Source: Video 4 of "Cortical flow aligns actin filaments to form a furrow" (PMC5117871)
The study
The authors film the actin cortex of one-cell C. elegans embryos during polarity establishment (pseudocleavage) and cytokinesis. They measure cortical flow and filament orientation, and compare them with a physical model of the cortex.

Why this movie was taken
Cortical flow usually runs along the long axis of the egg. This is a rare embryo, no RNAi mentioned, in which flow was initiated at the side (bottom), far from the posterior pole, attributed to off-site sperm entry. The label is not named in the caption; it is most likely Lifeact::mKate2 (filamentous actin), shown in intensity false colour (dark purple low, yellow-white high). Left: apparently the cortical plane; right: the medial plane of the same embryo. The circle probably marks the sperm pronucleus; the line and arrows are drawn overlays not explained in the caption. Spinning disk confocal; the clock (min:s) runs from 00:00 to 21:56, about 4 s per distinct frame (Methods state 2 s). Scale bar 10 µm.

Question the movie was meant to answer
How are cortical actin filaments oriented over time when flow starts at the side of the egg?

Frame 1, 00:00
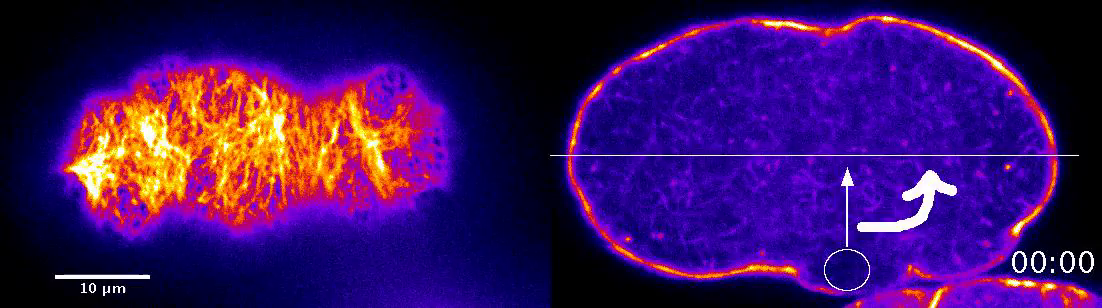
The one-cell *C. elegans* embryo is lined by an actomyosin cortex, a thin layer of actin filaments that non-muscle myosin II (NMY-2) pulls on under RhoA control. Other work shows that the sperm-derived centrosome, through Aurora A, lowers contractility in the nearby cortex. The more contractile cortex elsewhere then draws material away from that site, and this flow helps carry anterior PAR proteins to the opposite side. Because sperm usually enters near one pole, flow normally runs along the long axis, and filaments are thought to be compressed into a circumferential band at the pseudocleavage furrow. Here the cue lies on the flank, which separates flow direction from egg geometry: do filaments follow the flow or the egg's long axis?

The lateral cue already seems to be acting. In the medial plane, the probable sperm pronucleus sits against the flank, where the actin rim is thin and dim and the surface bulges, while strong actin persists around most of the remaining cortex. Indentations beside this region and on the opposite flank suggest that the rest of the cortex is contracting. The cortical plane holds a dense meshwork with bright, uneven bundles, many running across the long axis, though no single furrow-like band dominates. Flow itself cannot be judged from one frame.

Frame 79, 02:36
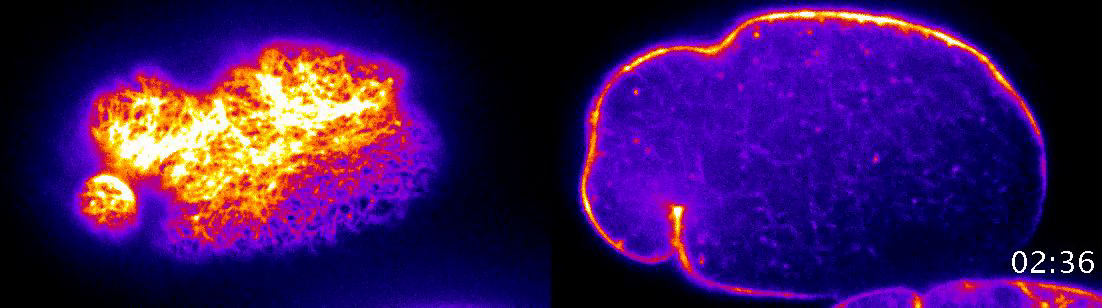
The actin-rich cortex flows away from the lateral cue, and its filaments reorganise as it goes. In the medial plane, the thin-actin zone widens in both directions for about two minutes: its near-polar border moves roughly 10 µm around the adjacent pole by 01:44, while the other border moves toward the opposite pole, then slows and folds deeply inward. Borders moving apart argue against simple rotation at this stage. Contractile cortex is probably pulling away from cortex relaxed by the centrosome.

In the cortical plane, the mesh itself is carried across the egg, away from the cue, at about 4–7 µm/min until roughly 01:00. It is compressed across the egg while being slightly stretched along it. The earlier cross-axis bundles give way at about 01:15, and by 02:08–02:32 bundles run mostly along the egg's long axis, perpendicular to that flow. This favours compression by flow over a fixed egg-axis template.

From about 02:00 the flow turns. The near-polar half of the cortical mesh begins streaming along the egg toward the opposite pole, reaching 11–12 µm/min by 02:24, mostly on the flank away from the cue, while actin thins at the near pole. Filaments are still lengthwise, so their alignment reflects the earlier lateral compression rather than the new flow. The round cortical patch is probably the lobe beyond the fold, not a separate cell.

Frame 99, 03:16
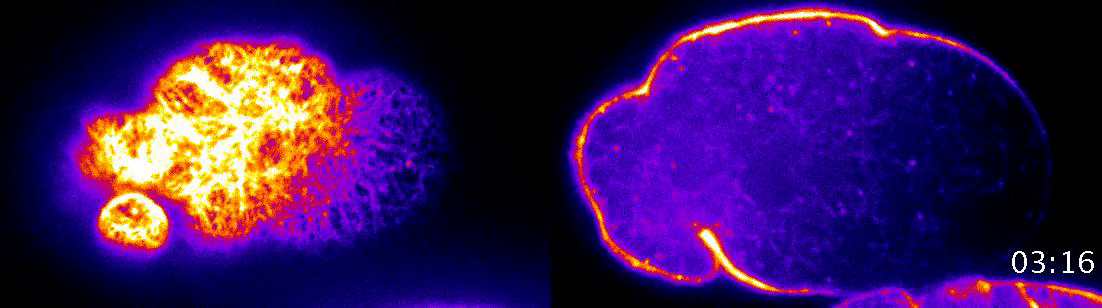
The zygote's polarity is swinging toward the long axis: the low-actin domain now caps the near pole, which is probably becoming posterior. On the flank opposite the cue, dense actin recedes about 8 µm from 02:48 to 03:16, faster than the earlier retreat, leaving a thin, dimming rim. A step forms at its trailing edge, probably where contractile cortex meets relaxed cortex.

Much of this is a turning of the cortex within the plane of the egg. Rim features along the flank opposite the cue and around the far pole all travel in one sense at roughly 11–14 µm/min, slowing toward the cue side, where the deep fold tilts and shifts about 3 µm back toward the near pole. In the cortical plane, the mesh opposite the cue moves away from the near pole at about 13 µm/min, while the cue side stands still or drifts the other way. In other laterally triggered zygotes the posterior domain likewise moves to the nearest pole, called axis convergence, and simulations attribute this to tension from aligned bundles (PMC13630317). The lengthwise bundles present just beforehand fit that idea but do not prove it.

The turning cortex is also compressed along the egg. The dense–sparse boundary goes from lengthwise to crosswise, and the lengthwise alignment is erased into a mixed mesh by about 03:00, within a minute of the flow turning. Cytoplasmic actin signal also falls in the near-polar half.

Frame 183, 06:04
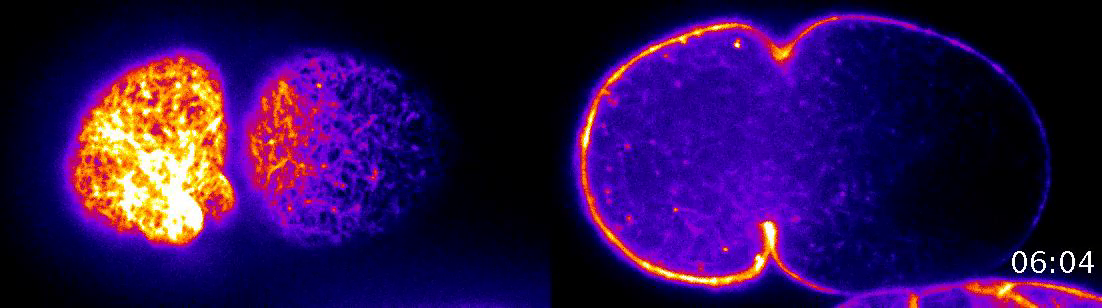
The zygote has converted its lateral start into long-axis polarity and built what is most likely the pseudocleavage furrow. Opposite the cue, the step at the actin border moves about 4–5 µm anteriorly by 03:44, then slows to 1–2 µm per half-minute as it deepens into an indentation. On the cue side, a second fold appears by 04:12 and also moves anteriorly, while the older fold drifts back; they converge and fuse by 05:36. Posterior borders on both flanks now move anteriorly, so rotation alone cannot explain this stage, although it may have helped earlier.

In the cortical plane, filaments at the narrowing neck run mainly across the long axis by 04:12, roughly 90° from the earlier lengthwise bundles. This fits compression realigning filaments as flow turns, though furrow contraction could reinforce it. By 05:36 the neck has left the focal plane, hiding its filaments. The anterior lobe merges into a rounded, actin-rich half; the posterior keeps a sparse mesh.

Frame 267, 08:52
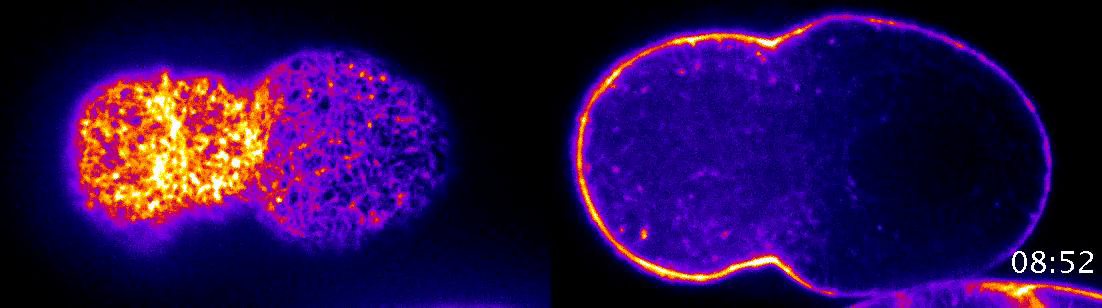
The zygote is relaxing its pseudocleavage furrow but keeping the actin asymmetry that came with it. The flank opposite the cue opens first, to about half its depth by 07:30, then hesitates and dips slightly again until about 08:20. The deeper cue-side fold shrinks more steadily, from roughly 6 to 2 µm, so by 08:52 both are shallow. The flow that fed the furrow dies away at the same time: posterior cortex still moves anteriorly at about 3 µm/min until 07:30–08:00, but is nearly still by 08:44. With the anterior rim bright and the actin border hardly shifting, domain expansion has stalled. In other zygotes too, cortical flow and ruffling cease as pseudocleavage disappears (PMC13630317), while PAR proteins maintain polarity.

In the cortical plane, the neck returns to focus by about 07:28. Its dense mesh includes cross-axis bundles around 07:56, supporting the earlier crosswise alignment, but by 08:52 filaments overall are close to mixed in direction, as expected if compression has eased. A crosswise actin band also appears mid-anterior at 08:52, perhaps local contraction.

The posterior cortex regains actin: its mesh fills in with short bundles and puncta, and the very dim rim at the posterior pole brightens more than twofold in the medial plane, so this is not only better contact with the cortical focal plane.

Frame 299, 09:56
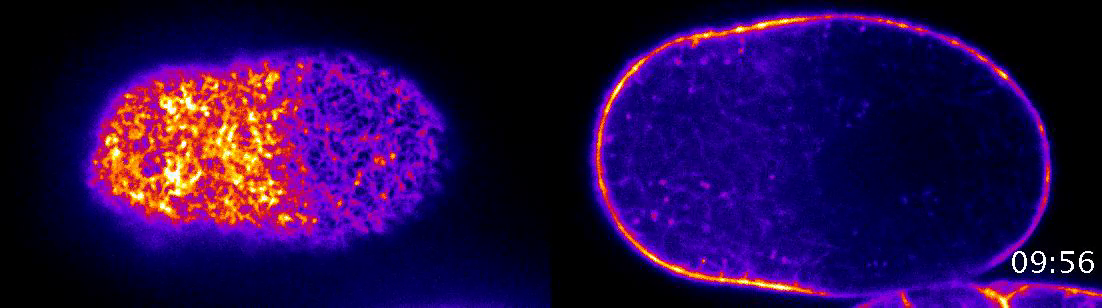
The zygote finishes dismantling its pseudocleavage furrow while keeping its long-axis actin asymmetry. The last cue-side fold flattens by about 09:24–09:36, leaving smooth flanks. As the waist fills out, the anterior pole draws inward by roughly 2–3 µm while the posterior pole barely moves. This is what a cell of fixed volume would do as circumferential tension falls and it rounds back to a plain ovoid.

In the cortical plane, the crosswise mid-anterior band and the bundles at the actin border persist to about 09:24, then break into separate clumps and short, mixed bundles. The band was therefore transient, probably a brief local contraction. Loss of crosswise order alongside furrow opening suggests that the alignment needs continuing compression, though normal filament turnover must do the erasing.

The dense–sparse border stays near mid-cell, and the anterior rim thins slightly but remains brighter than the posterior one. Actin asymmetry thus outlasts the furrow, consistent with PAR-based maintenance, although PAR proteins are not imaged here.

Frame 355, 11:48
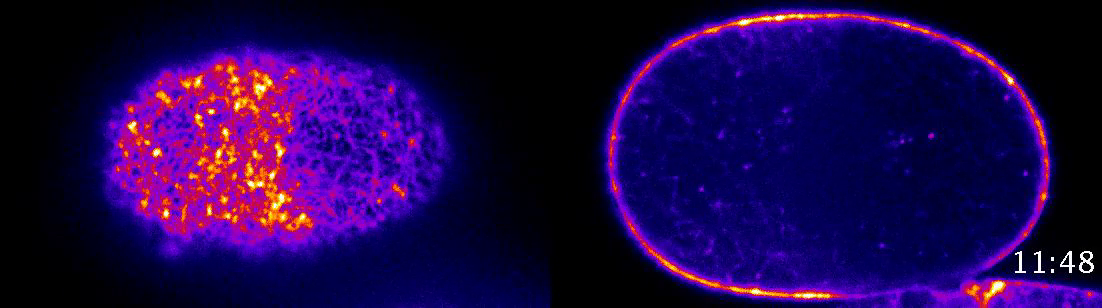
The zygote is winding down its anterior actin cortex, probably moving from polarity establishment into the quieter maintenance phase. In the cortical plane, the dense anterior mesh thins steadily into a sparser network with isolated clumps, first and most strongly toward the anterior pole. The densest remaining actin lies just ahead of the mid-cell border, which barely moves after about 10:16. In other zygotes the fibrous mesh likewise gives way to discrete puncta around pronuclear meeting (PMC2323969). With almost no cortical flow left, turnover with less RhoA-driven assembly explains the thinning better than transport does.

The two poles now change in opposite directions. In the medial plane the anterior rim keeps dimming while the posterior rim keeps brightening, and from about 11:20 the posterior pole is the brighter one. Bleaching cannot do that. In other zygotes total cortical ECT-2, the RhoA activator, falls at this stage while rising slightly on the posterior cortex (PMC9799973), which could be the cause here. The cortical plane still shows more actin anteriorly, so the asymmetry is being redistributed, not lost.

Clumps sometimes line up in short crosswise rows, as at 10:32 and 11:08, but filament direction stays mixed overall, so the crosswise alignment has not returned.

The anterior pole retracts about 1.5 µm more, mostly by 10:32, as rounding finishes. The anterior cytoplasmic network also fades. Bright actin clusters appear transiently in the posterior interior; whether they are linked to pronuclei or vesicles cannot be told here.

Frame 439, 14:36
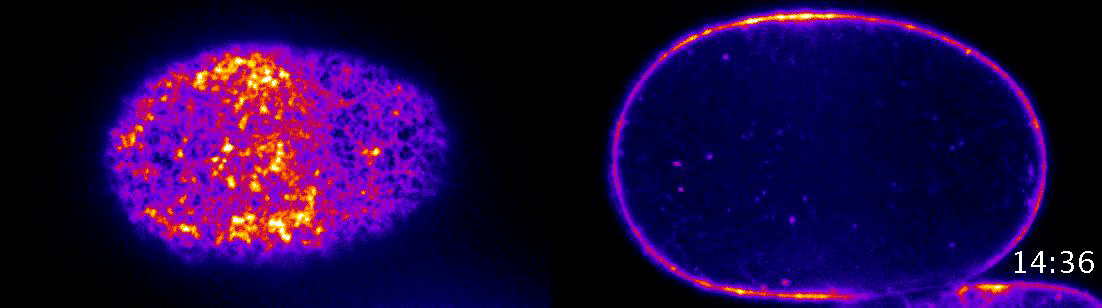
The zygote stays in a quiet, maintenance-like state: the cortex remodels without furrowing or measurable flow, and polarity persists as a belt of actin anterior to mid-cell rather than as a simple pole-to-pole gradient. Actin keeps thinning over the anterior pole, while both flanks just anterior to mid-cell stay bright. The posterior pole's rim, brighter than the anterior one for most of this period, falls back to about the same level by 14:36. In the cortical plane, the remaining dense actin forms a broad belt. It is a band of density rather than of clear alignment, because its clumps and short bundles look mixed in direction, as expected if little flow compresses them.

The belt's edge, sharp until about 12:16, softens progressively as intermediate-density mesh spreads a micrometre or two posteriorly. Local assembly or relaxation of the border could explain this. The posterior mesh becomes somewhat denser by about 12:30 and then fluctuates, with open patches again visible by 14:36, so turnover continues there.

The anterior cytoplasmic network fades almost completely by 13:12, leaving scattered puncta. Pronuclei cannot be identified, so the cell-cycle stage remains an inference, but no cytokinetic furrow has begun.

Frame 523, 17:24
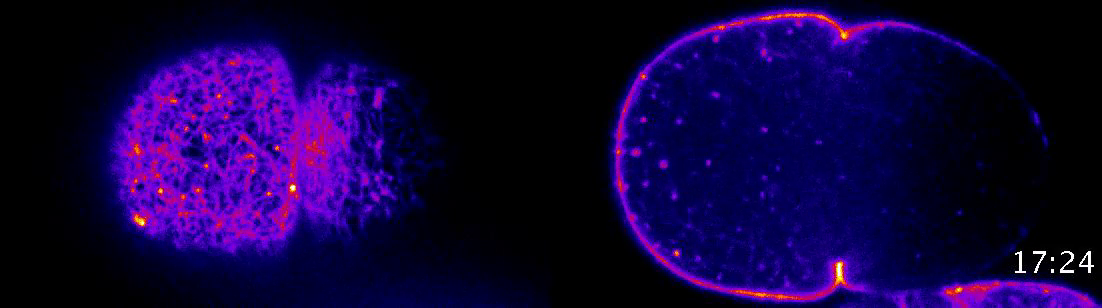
The zygote enters cytokinesis, assembling a contractile ring across the long axis despite its lateral start. The posterior pole changes first: its actin rim fades steadily from about 15:00 and is almost gone by 16:28. From about 15:15 the posterior mesh starts moving anteriorly, speeding up from 3 µm/min to 13–16 µm/min by 16:36–17:08. The old belt breaks up meanwhile, its clumps shrinking and fading by 16:00. In other zygotes cortical ECT-2 is displaced from the posterior cortex in anaphase (PMC9799973), so relaxation there probably lets the cortex be pulled toward the equator.

A band of crosswise bundles appears near mid-cell by 16:08–16:16, a few micrometres behind the belt's centre. By 16:56 it narrows from roughly 6 to 3 µm as both flanks indent. Crosswise order at the furrow rises as the posterior cortex streams in and, from about 16:50, the anterior cortex moves toward it too. Converging flow could therefore align the filaments. However, zygotes with severely reduced flow still build a ring, aligned by equatorial myosin and plastin (PMC7546906), so alignment here does not by itself show compression at work.

By 17:24 the posterior mesh beside the furrow is drawn into crosswise streaks, while the anterior mesh stays mixed. The furrow is deeper on the former cue side (about 3 versus 1.5 µm), but uneven ingression is normal in zygotes.

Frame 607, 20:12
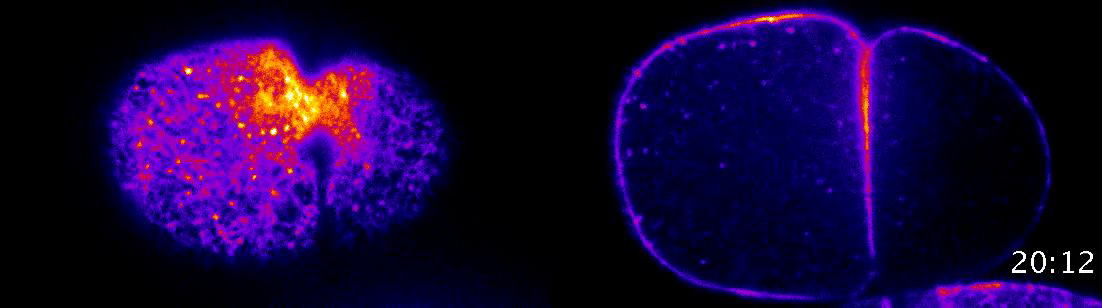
The zygote divides by strongly one-sided furrowing. The cue-side furrow deepens from about 3 to 11 µm by 18:20 and spans nearly the whole cell by 19:16, roughly doubling its speed to about 16 µm/min. Dense actin marks its leading tip, as expected for an eccentrically closing ring; in other zygotes, anillin and septins promote such asymmetry (PMC12013513). One embryo cannot link this side to the original cue.

The opposite furrow flattens by 18:20, and from about 17:50 to 19:15 the whole imaged cortex sweeps around the egg toward the leading furrow. The anterior half moves at up to 16 µm/min and the posterior half at up to 10 µm/min, both in the same direction. The dominant side probably drags cortex around with it; rotational cortical flow, which other work finds in compressed embryos (PMC6803361), is an alternative. The sweep carries dense patches from the opposite flank into view on both sides of the cleft, where they brighten and merge by 19:16 into a bridge that refills part of it. The posterior cortex keeps moving toward the bridge, so cortex is probably drawn to the last-closing part of the ring, with local assembly also possible. The crosswise streaks fade by 18:20, and the bridge shows density rather than clear alignment.

After 19:16, the new partition dims in the medial plane although the bridge is still present at the imaged surface. The posterior rim regains actin while the anterior dims, weakening the asymmetry between daughters. Abscission cannot be judged.

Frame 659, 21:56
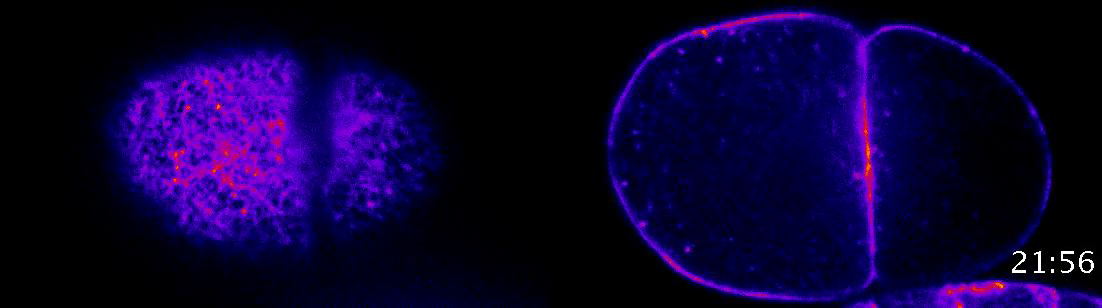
The two daughter cells finish separating at the imaged surface, and the actin gathered around their boundary then winds down. In the cortical plane, the bridge thins and blurs from 20:32 while its flanks stay dense. By 21:20 a continuous cleft runs between the anterior cell (AB) and the smaller posterior cell (P1). Blurring without a visible snap suggests that the bridge folds inward, out of the focal plane. Late ring closure could pull it in, or rounding of the daughters could deepen the cleft.

The patches beside the cleft fade mostly after 21:04, on both sides, leaving mixed meshes without a lasting crosswise band. Turnover without renewed assembly probably disperses them. Along the partition, the brightest actin shifts from the end opposite the cue toward the middle, where it could be a ring remnant or new contact cortex. AB's cortical mesh remains denser than P1's, so some actin asymmetry passes to the daughters.

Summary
The zygote's actomyosin cortex contracts away from a sperm-derived cue, and this flow is thought to polarise the cell and align its filaments. Here the cue began on the flank (00:00), and the cortex flowed across the egg away from it at 4–7 µm/min for about a minute. From about 02:00 the cortex turned within the plane of the egg and streamed along the long axis, so that by 03:16 low actin capped the nearest pole. This matches the axis convergence described in other laterally triggered zygotes (PMC13630317). A probable pseudocleavage furrow deepened by 06:04, then relaxed by 09:56 as flow stopped, but the actin asymmetry outlasted it, consistent with PAR-based maintenance (PARs were not imaged). From about 10 to 15 min the cortex thinned into clumps without furrowing or flow. The posterior rim then faded from about 15:00, posterior cortex streamed anteriorly, and a crosswise actin band formed near mid-cell by 16:16. The cue-side furrow crossed nearly the whole cell by 19:16 while the surrounding cortex swept toward it. By 21:56 a larger AB and a smaller P1 were separated by a partition, with cortical actin still denser in AB.

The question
The movie answers this fairly well for polarity establishment. Filaments were mostly crosswise at 00:00, before they could respond to the lateral flow. Under that flow they lost this order by about 01:15 and became lengthwise by 02:08–02:32, perpendicular to it. After the flow turned along the egg, alignment was erased by about 03:00 and crosswise again by 03:30–04:20, so orientation lagged the change in flow by about a minute. A polar-triggered embryo from the same study stayed crosswise throughout its polarising flow and never became lengthwise. Filaments therefore aligned across the direction of compression rather than to a fixed egg axis. Crosswise order had largely faded by 09:56, once flow stopped, and returned at cytokinesis with converging flow (16:08–17:24). That return is weaker evidence, since ring alignment does not require strong flow (PMC7546906). The neck was out of focus by 05:36–06:04, and this is one embryo.

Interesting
1. Lengthwise bundles formed just before and during the cortex's turn toward the nearest pole (02:00–03:00). In simulations, tension from such bundles rotates the posterior domain (PMC13630317). The sequence is clear but the cause is not. Test: cut the lengthwise bundles with a laser in lateral-cue embryos and measure whether the axis still converges.

2. The cue-side furrow was the deeper one in both pseudocleavage (06:04) and cytokinesis (17:24). Memory of the cue is unlikely to be the only reason, because a polar-triggered embryo of the same study also furrowed deeper on one and the same flank both times. Test: score furrow side in many isolated lateral-cue and polar-cue embryos, with and without anillin depletion.

3. The posterior pole's rim, nearly empty of actin at 03:16, recovered until it outshone the anterior pole (11:20 to about 14:00), then vanished again by 16:28. In the polar-triggered embryo the posterior rim also recovered and faded before furrowing, so this is probably normal. It could follow the cell-cycle changes in ECT-2 reported on the posterior cortex (PMC9799973). Test: image ECT-2 or a RhoA sensor with actin and compare their timing at both poles.

